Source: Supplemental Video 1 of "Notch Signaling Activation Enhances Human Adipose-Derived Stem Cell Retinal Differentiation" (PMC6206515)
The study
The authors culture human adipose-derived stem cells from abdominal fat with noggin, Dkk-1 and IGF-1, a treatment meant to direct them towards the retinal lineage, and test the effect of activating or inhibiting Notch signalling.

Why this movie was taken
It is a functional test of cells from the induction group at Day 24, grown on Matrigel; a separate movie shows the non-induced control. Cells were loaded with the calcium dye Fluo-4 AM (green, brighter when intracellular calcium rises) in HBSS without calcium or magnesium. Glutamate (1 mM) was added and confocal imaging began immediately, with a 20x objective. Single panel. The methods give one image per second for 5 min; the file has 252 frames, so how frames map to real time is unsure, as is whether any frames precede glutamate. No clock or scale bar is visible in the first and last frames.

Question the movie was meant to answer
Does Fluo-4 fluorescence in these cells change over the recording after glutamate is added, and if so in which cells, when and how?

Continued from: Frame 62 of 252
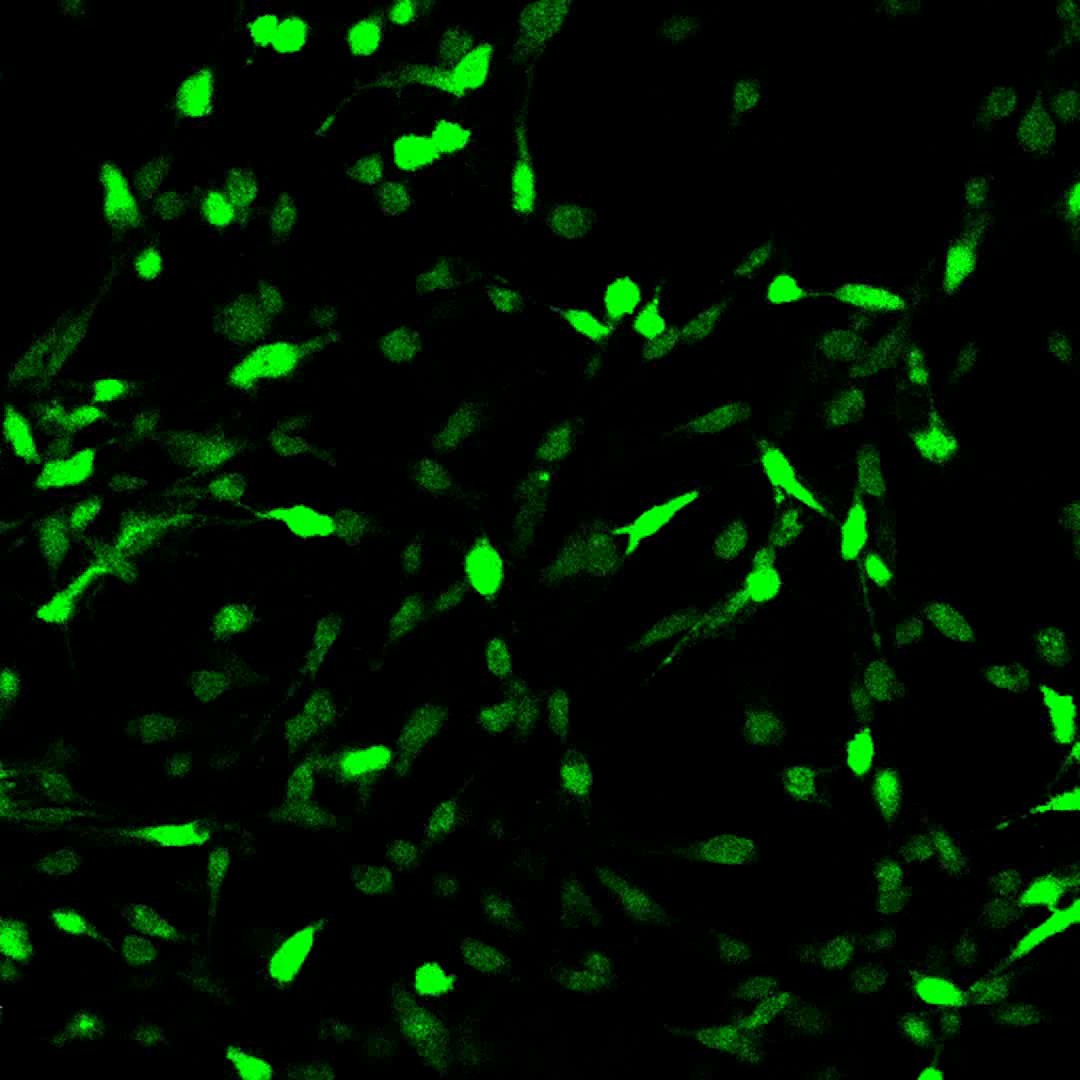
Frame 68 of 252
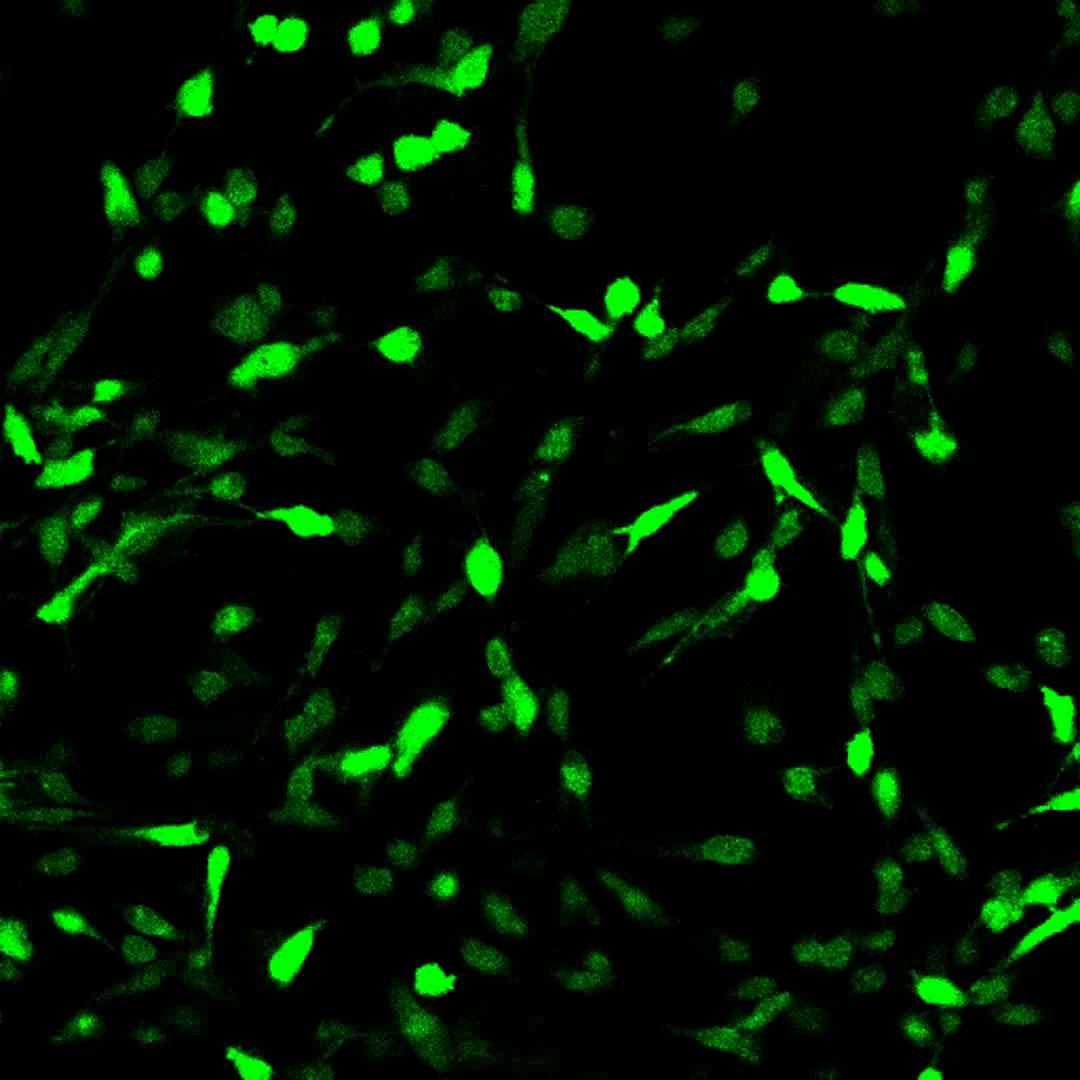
The calcium response is still spreading, but recruitment seems slower: about seven cells raise Fluo-4 clearly, against about a dozen in the previous, slightly shorter interval. A thin spindle at lower left fires first, around frames 63-64, beside an earlier responder. A solitary rounded cell left of centre and a large elongated cell below it climb at frames 66-67, and the latter adjoins a cell already high in calcium. One cell in a small cluster below centre follows at frames 67-68 while its touching partners stay much dimmer, so contact alone does not set who fires. These late onsets probably reflect lower receptor density or slower IP3 build-up, with local ATP or gap-junction signalling possible in the adjoining pairs.

Most responders stay saturated. The branched responder near the top is the clear exception: it has now lost about a quarter of its peak signal in both body and process, so clearance is outpacing release there well ahead of the rest of the population.

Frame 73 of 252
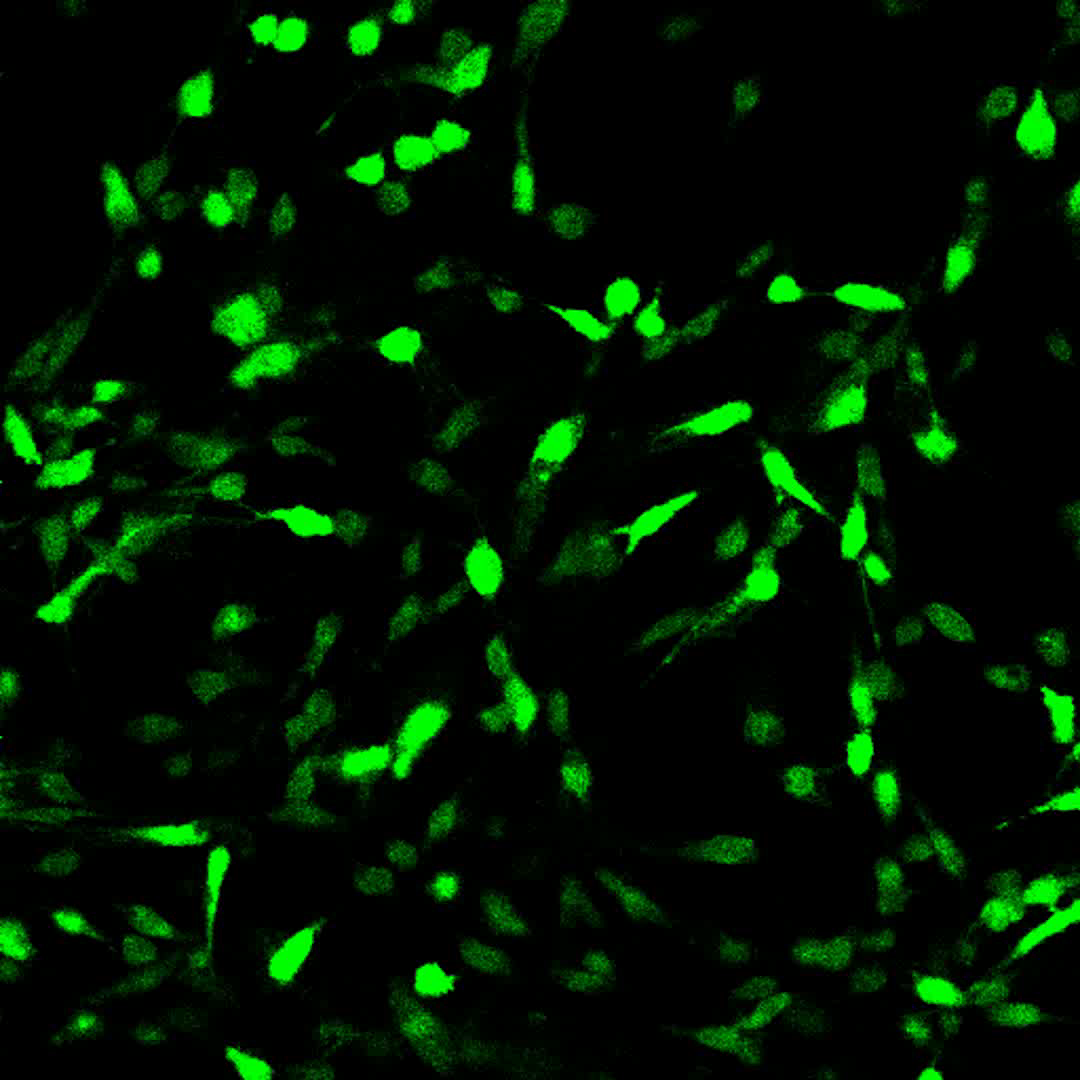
The calcium response is still recruiting at about the same pace, with six clear newcomers. Around frames 70-71 a rounded-to-elongated cell near the centre, a tapering cell to its right and a solitary teardrop-shaped cell near the upper right begin to rise. A cell next to an earlier responder at lower right climbs over the same frames. Two more follow at frames 72-73, right of centre and left of centre. Several newcomers touch no active cell, which again fits individual release thresholds being crossed late. The left-hand one lies beside an early responder but fires long after it, so its silence was delay rather than inability; slow local coupling or its own threshold could explain that.

Clearance is becoming more convincing. The branched responder near the top loses more Fluo-4 signal from its process, and a long spindle to its right also dims along its process. Thin processes probably show recovery first because their dye signal falls below saturation sooner, while pumps may also clear their small volume faster. Most responding cell bodies remain saturated.

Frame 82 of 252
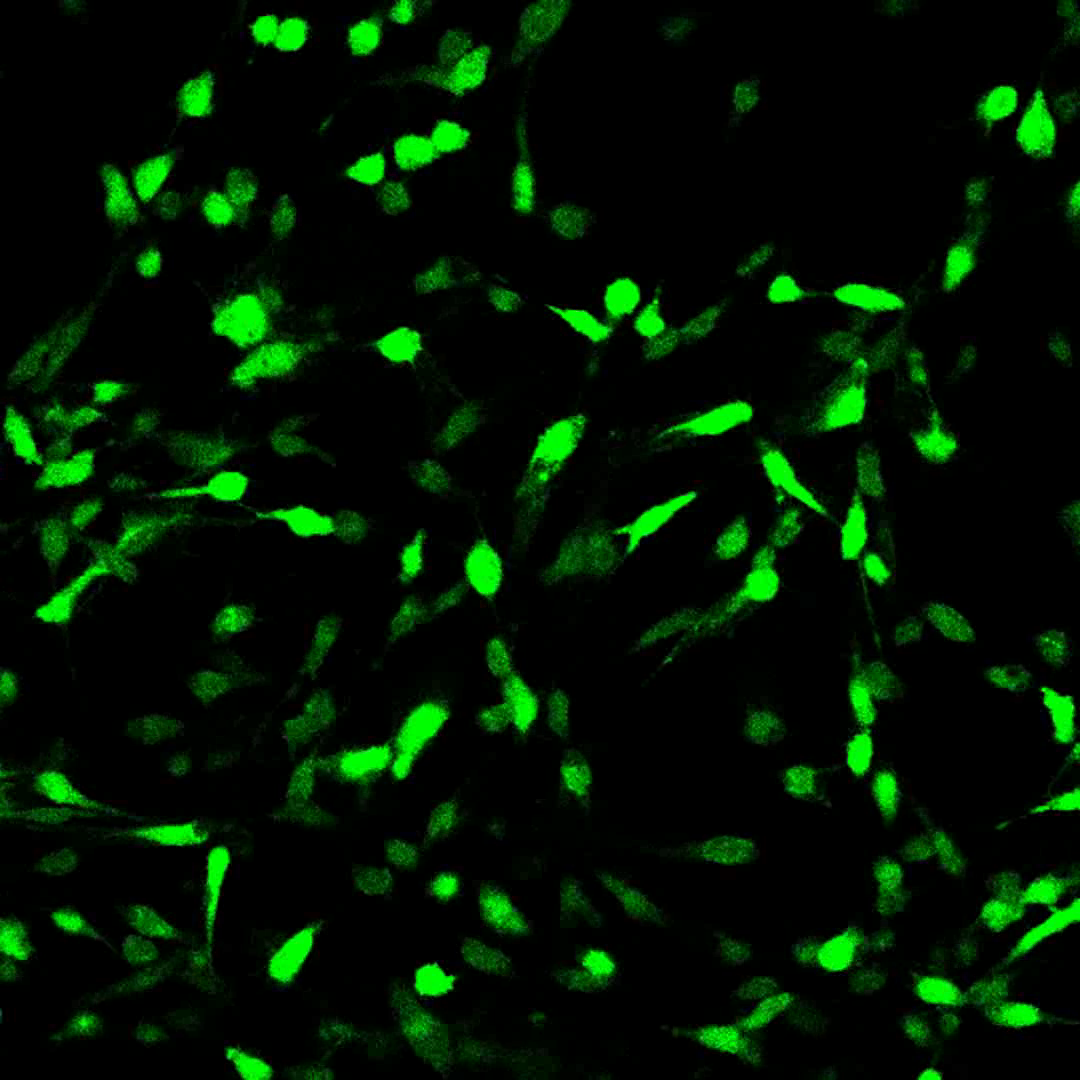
The calcium response keeps recruiting cells at roughly the same pace while clearance progresses in early responders. About eight more cells raise Fluo-4: a rounded cell beside the upper-right teardrop-shaped responder is bright by frame 75, a small elongated cell left of centre and a cell with a long process at left follow around frame 77, and a spindle at lower left is up by frame 79. Toward the bottom, one cell climbs gradually from about frame 75, a second rises steeply between frames 79 and 81, and a third is still rising at frame 82. This range of speeds probably reflects how quickly each cell reaches regenerative store release.

The upper-right pair fire several frames apart, so delayed local signalling is possible, but two of the bottom responders leave adjoining partners dim.

The branched responder near the top and the long spindle beside it keep dimming, now in their bodies too. Calcium removal is probably overtaking release there. Cells that never responded keep their Fluo-4 level over the same frames, so bleaching explains little of the fall, though dye loss from the active cells could contribute.

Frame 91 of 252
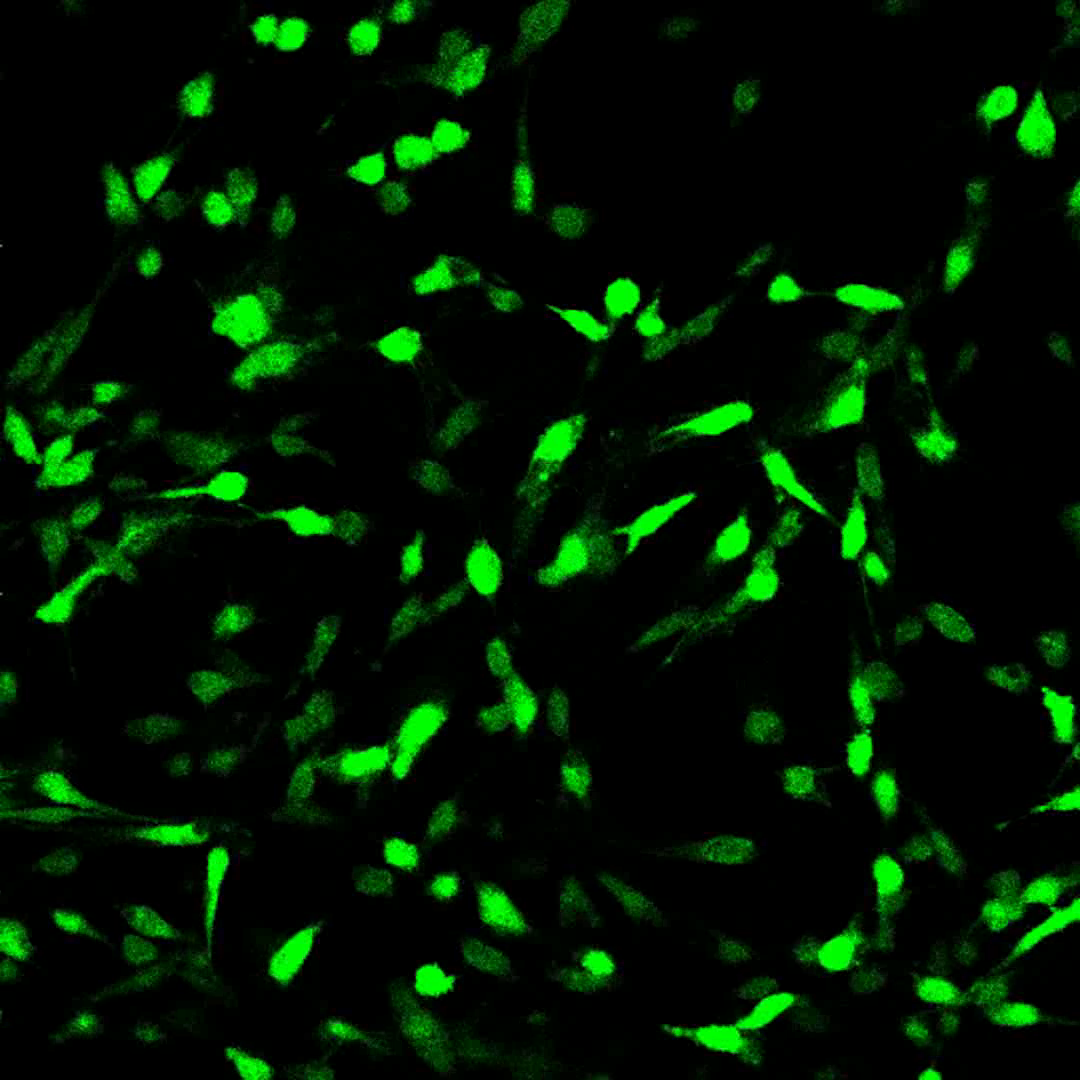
Calcium release is still recruiting cells late while more early responders begin to recover. About six more cells raise Fluo-4 clearly. A cell right of centre completes its rise by about frame 87, as a small rounded cell in the lower centre starts climbing. A cell left of the upper central group and one in the lower right chain are bright by frame 91, as are two adjoining cells near the bottom.

The most informative newcomer is the large diffuse body near the centre. Calcium rises slowly there from about frame 87, then one end saturates while the part nearest the forked spindle, an early responder, stays much dimmer. This may be two overlapping cells or a rise not yet filling one cell; either way, it gives little support to direct relay from the spindle.

The branched responder dims further, and several rounded cells near the top now show slight loss from saturation; about a third of responders have lost at least 15% of their rise. This probably reflects pumps outpacing release, since cells that never responded are not fading alongside. Many central responders stay saturated.

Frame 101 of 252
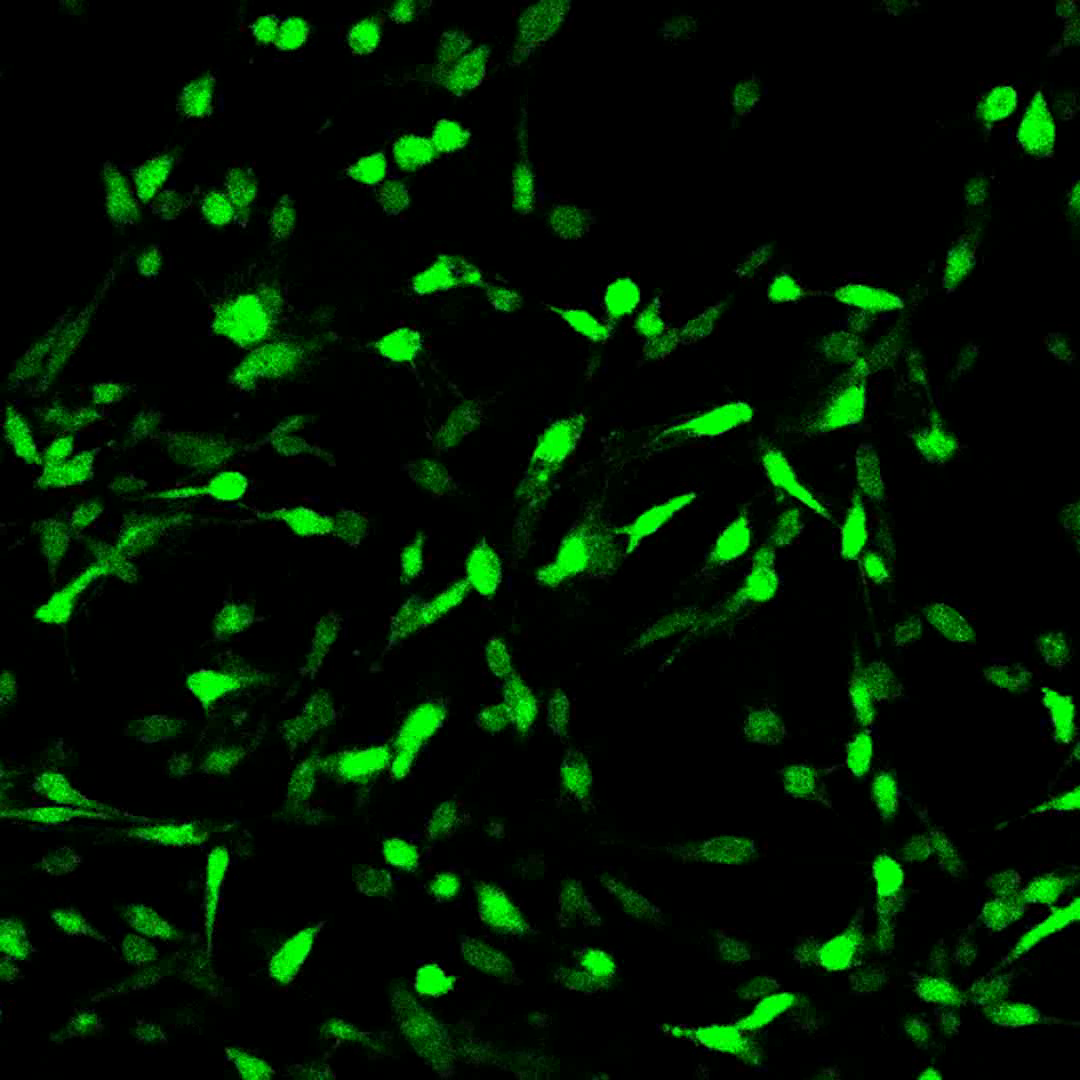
Recruitment into the calcium response is slowing while recovery spreads through earlier responders. Two cells respond strongly. A triangular cell at lower left, touching no bright responder, climbs around frames 93-94 and saturates by about frame 96, while the dimmer process or cell beside it brightens much less. A spindle left of centre rises more gradually, between about frames 94 and 101. One end of it meets a rounded cell that responded much earlier, but calcium climbs first in the middle of its body, and the part at the contact follows about a frame later. Release therefore seems to have started inside the spindle, which gives little support to transfer through that contact. A thin elongated cell near the lower-left margin and a partner of an upper central responder also brighten, less strongly, perhaps reflecting weaker store release.

The branched responder near the top and several rounded cells around it lose more Fluo-4 signal, and over half of all responders are now below their peak, although many central ones remain saturated. Clearance probably overtakes release at different times in different cells. That uneven loss, with non-responding cells unchanged, makes bleaching a poor explanation, though saturation could hide losses in the brightest cells.

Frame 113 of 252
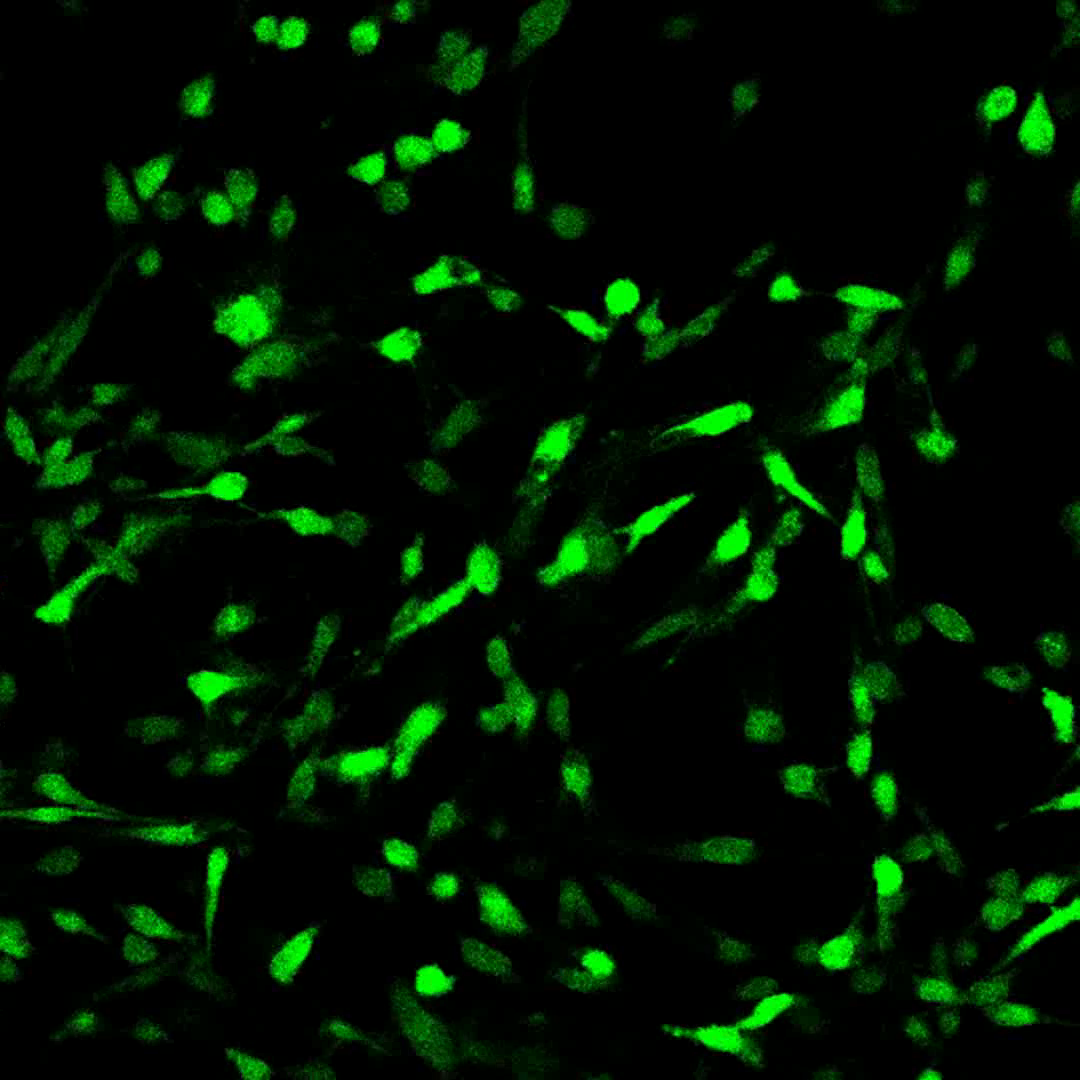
Recruitment into the calcium response has nearly stopped, and the population is shifting towards slow recovery. Two cells respond clearly. A small faint cell at the upper right, squeezed between a horizontal spindle-shaped responder and a rounded cell, climbs from about frame 101 and reaches several times its starting level by frame 109. It touches the spindle-shaped cell, which fired about forty frames earlier, so any relay would have been very slow; a late threshold of its own is at least as likely. The upper cell of a forked pair at left raises Fluo-4 from about frame 107 and stays moderately bright without saturating. Its touching partner stays dim, so contact again does not decide who fires.

The spindle left of centre keeps filling: calcium that rose first in its body now extends into the process at its far end. That fits release spreading through the cytoplasm.

The rounded responder touching it now falls below saturation in places, as do an elongated cell at lower left and several bodies near the bottom. Pumps are probably overtaking release there. Many central responders remain saturated, so calcium stays high far longer than a brief spike, which argues against rapid, action-potential-like transients.

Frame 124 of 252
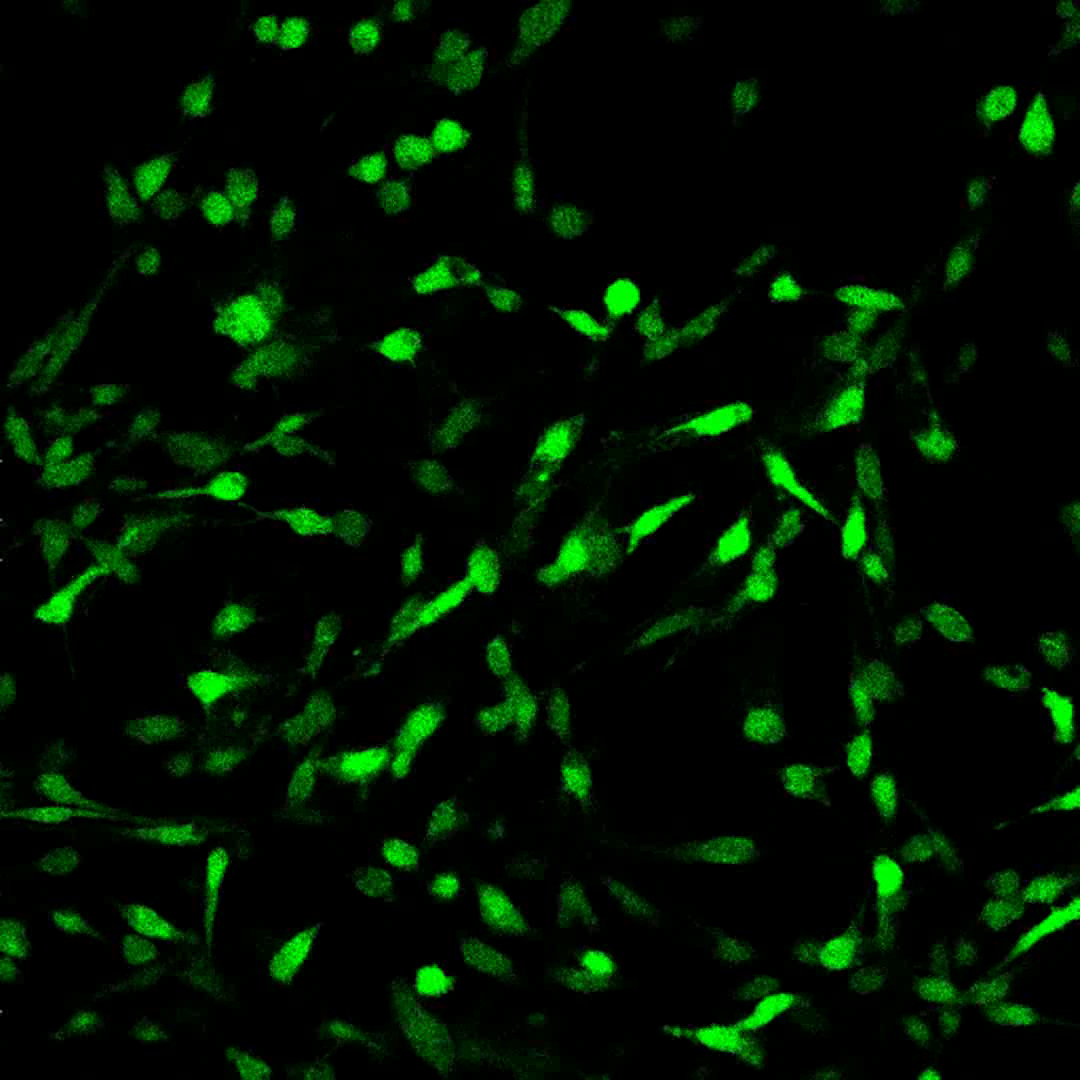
Slow recovery now dominates, and recruitment has almost stopped. The clearest late rise is in a solitary rounded cell right of the lower centre, where Fluo-4 climbs gradually to a moderate level without saturating. It touches no bright cell, so weak or late store release of its own is the simplest reading. The elongated cell at lower left that crept up early in the recording also climbs a little further, again without a steep phase.

Clearance reaches more responders: nearly nine in ten have now lost at least 15% of their rise. The teardrop-shaped cell near the upper right, the rounded cells of the upper central group and the elongated cell below left of centre all drop further below saturation. The large diffuse body near the centre becomes more even as its bright end fades towards the level of the dimmer part, which fits either recovery in one of two overlapping cells or calcium evening out within a single cell.

The central rounded responder and several spindles around it stay saturated. Pumps are probably restoring calcium slowly against continuing release, and with little external calcium, emptying stores could help end the response.

